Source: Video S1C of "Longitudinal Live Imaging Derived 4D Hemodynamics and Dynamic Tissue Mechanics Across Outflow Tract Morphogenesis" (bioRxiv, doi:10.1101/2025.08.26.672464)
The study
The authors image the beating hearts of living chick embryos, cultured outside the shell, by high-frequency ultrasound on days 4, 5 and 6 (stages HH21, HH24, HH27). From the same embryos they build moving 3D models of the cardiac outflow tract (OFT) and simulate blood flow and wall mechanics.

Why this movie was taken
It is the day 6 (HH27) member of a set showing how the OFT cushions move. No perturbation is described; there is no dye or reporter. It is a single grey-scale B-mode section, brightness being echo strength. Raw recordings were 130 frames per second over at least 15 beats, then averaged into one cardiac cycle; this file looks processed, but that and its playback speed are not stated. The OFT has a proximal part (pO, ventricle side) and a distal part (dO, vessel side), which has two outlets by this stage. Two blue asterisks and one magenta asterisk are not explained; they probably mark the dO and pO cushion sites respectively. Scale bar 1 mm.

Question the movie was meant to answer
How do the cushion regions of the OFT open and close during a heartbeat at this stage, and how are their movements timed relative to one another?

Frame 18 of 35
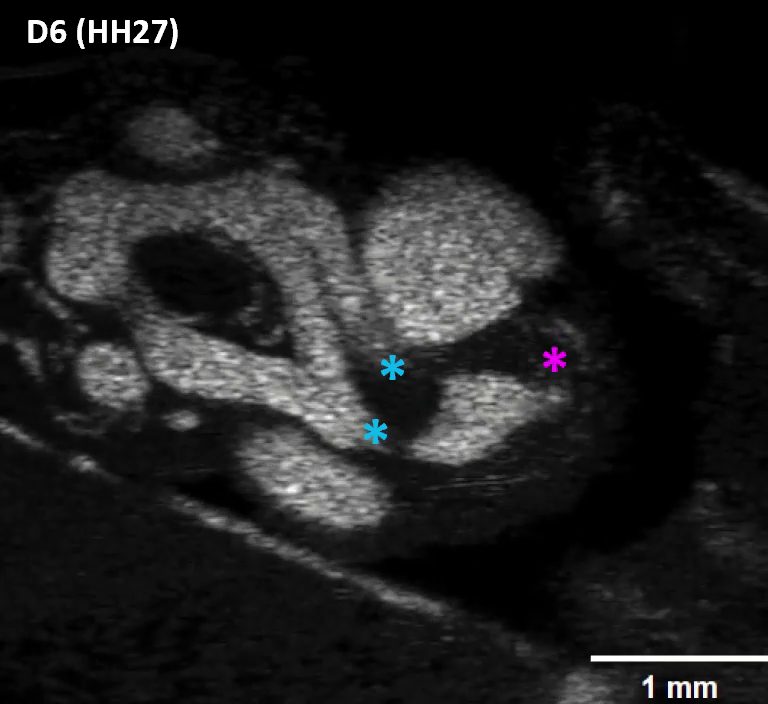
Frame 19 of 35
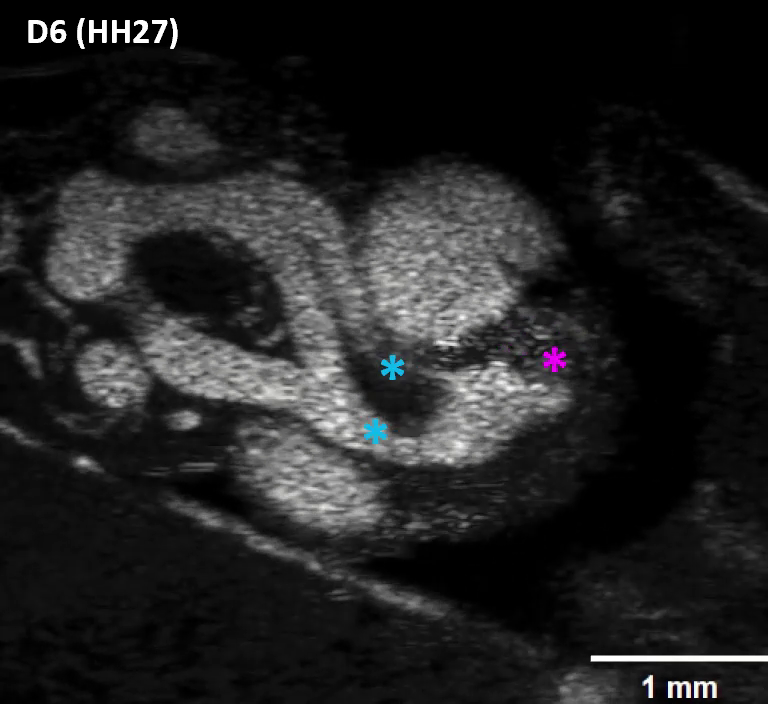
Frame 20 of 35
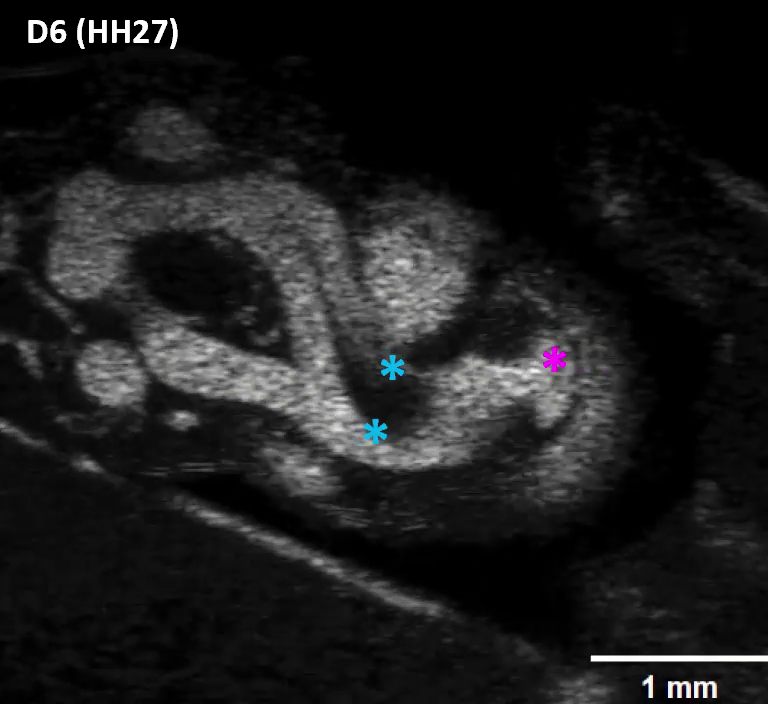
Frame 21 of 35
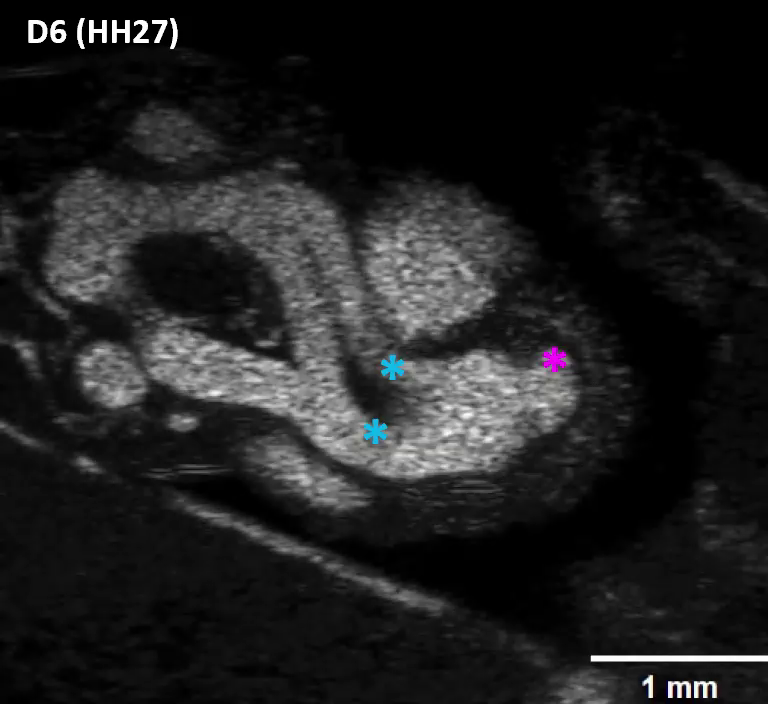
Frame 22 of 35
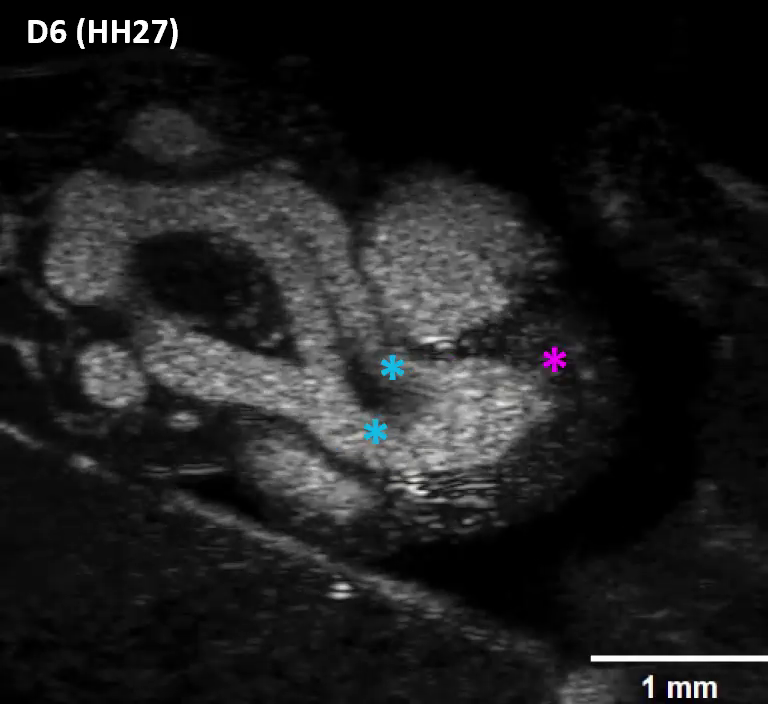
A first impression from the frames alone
The distal tract reopens to the arteries while the atria are still full. Seen: in frame 18 the distal plug separates artery from pocket. In frame 19 a continuous blood band joins them along the outer wall and the pocket is larger, yet neither presumed atrium has shrunk. Frames 24-25 and 12-13 show the same phase of the replayed average. Established: a competent outlet valve should stay shut until ventricular pressure exceeds arterial pressure, usually after atrial emptying. Inference: relaxing outflow muscle may release the seal, admitting some arterial blood, so the cushion valve would be gated partly by wall tone rather than pressure alone. Flow direction is not visible, and inflow from the proximal side or from out of plane could also enlarge the pocket.

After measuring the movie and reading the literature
Embryonic heart outlet reopens before the atria empty
In one day-6 chick heart, filmed in one section, the lower of two outlet channels to the arteries reopens while both atria are still nearly full, whereas in the day-5 movie the outlet reopens only around the time the atria are emptiest; what opens it, and which way blood then moves, are untested.

What could not be tested comes first. Nothing here records pressure, muscle tone or flow direction, and there is no independent second day-6 heart. The early opening is seen; its cause and any backflow are not.

The day-6 embryonic heart closes its exit with soft cushions squeezed by the outflow wall. The reader saw the lower distal outlet reopen before the atria had emptied. The pixels agree, in 3 of 3 displayed passes of one averaged cycle, so in one heart. When shut, the weakest point between artery and pocket has 0.22-0.35 of blood brightness; in frames 13, 19 and 25 it is 0.69-0.80, against 0.81-0.98 in ejection, and the band is about 0.13 mm thick. The pocket grows 31-43%. The atria have not shrunk in frame 13, are within 4-8% in frame 19 (-4%, +8%) and have just begun to empty in frame 25 (-11%, -5%). One sampled step later they have lost 53% and 80%. Static landmarks stay within 0.3 px and frame 19 is no blend. The upper outlet does not visibly open then, so this is 1 of 2 outlets in this plane.

The day-5 movie differs. There the outlet is shut in two distinct frames with atria at about 20% and 10% of full area, and open in two near-identical frames at the same atrial size. The paper's Fig 1F shows the same contrast. One section per stage cannot establish a developmental change.

The day-6 3D model does not settle it. Its outflow tract begins to widen during closure and continues after opening, before the large ventricular expansion, which fits wall relaxation. But opening times were imposed from cines, and the ventricular silhouette rises 10% before opening and falls 6% as the outlet widens, which fits the ventricle pushing blood out. Arterial area also rises slightly, not falls, when the bridge appears, against immediate drainage from the arteries.

I lean to wall relaxation releasing the seal (about 55%), with filling from the ventricle through the already open proximal cushion as the main rival (about 30%). The authors state proximal-then-distal opening and picture it with full atria, but do not discuss atrial phase, and they attribute the opening shear spike to ejection. Shear has magnitude only.

Nearest known: HH28 chick Doppler already mentions reverse velocity late in ventricular diastole (PMC8298253); an HH25 study treats the outflow as sealed during filling (PMC6889516). What remains new is the atrial phase of distal opening in this heart. Pulsed Doppler at both distal outlets with an atrial trace, in several embryos at HH24 and HH27, would decide: reverse flow before atrial contraction for reflux, forward flow only for the ventricular rival.

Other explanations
1. Blood comes from the ventricle through the already open proximal cushion and pushes the distal outlet open (about 30%). For: Fig 1F f/i draws the proximal cushion open first; S2C ventricular silhouette falls 6% as the OFT widens; the authors attribute the opening shear spike to ejection. Against: in the movie the atria have not yet emptied, so the main filling is still to come.
2. Section shift bringing a permanently open channel into view (about 10%). For: one 2D plane; upper outlet does not follow. Against: static landmarks fixed; authors drew the same sequence. S2C cannot exclude it because closure was imposed.
3. Frame order or averaging artefact (about 5%). For: about 6 of 55-70 reconstructed phases shown, held frames. Against: bridge at near full blood brightness, no blend; reversed order is physiologically implausible and contradicts the authors' order.
4. The sacs are not atria (<2%): authors label them A.

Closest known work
Nearest: PMC8298253 (opened at passages): pulsed Doppler of chick proximal OFT at HH25 and HH28; ligated HH28 hearts had 'longer durations of retrograde velocities during ventricular end-diastole, but otherwise' looked normal. Same: late-diastolic reverse flow near this stage, implied in controls. Differs: no cushion imaging, no atrial phase, no distal site; its figure was not seen.
PMC6889516 (opened): HH25; collapsed OFT treated as a valve so ventricular expansion draws only from veins. Agrees with HH24 closure; distal reopening not described in passages read.
PMC6463052 (opened): HH14-18 models all have some backflow, decreasing with stage.
PMC3402486 (opened): HH18, closure prevents backflow; expansion by relaxation plus filling.
PMC4827265 (opened): HH18 cushions as valves.
Left as new: the atrial phase of distal opening at HH27 (1 heart) and its contrast with HH24 (1 section). Searches 18, 19, 24-26, 30-32, 38 gave no matching title or opening; older avian Doppler papers outside PMC were not readable.

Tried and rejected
Blend test and registration: did not explain the bridge. Arterial area as evidence of reflux: 18.2k px shut, 18.6-18.9k bridged, 16.5k at atrial emptying. It rises, not falls, when the bridge first appears, which goes against immediate arterial drainage; the later fall fits reflux or peripheral run-off. The box abuts the moving atrium and neck, so not used as proof. S2C as a 3D test: withdrawn as proof, because opening time is imposed and the ventricular silhouette rises 10% before opening and falls 6% after it. Upper outlet: no opening detected in this plane at that phase. S1A viewed, not scored.

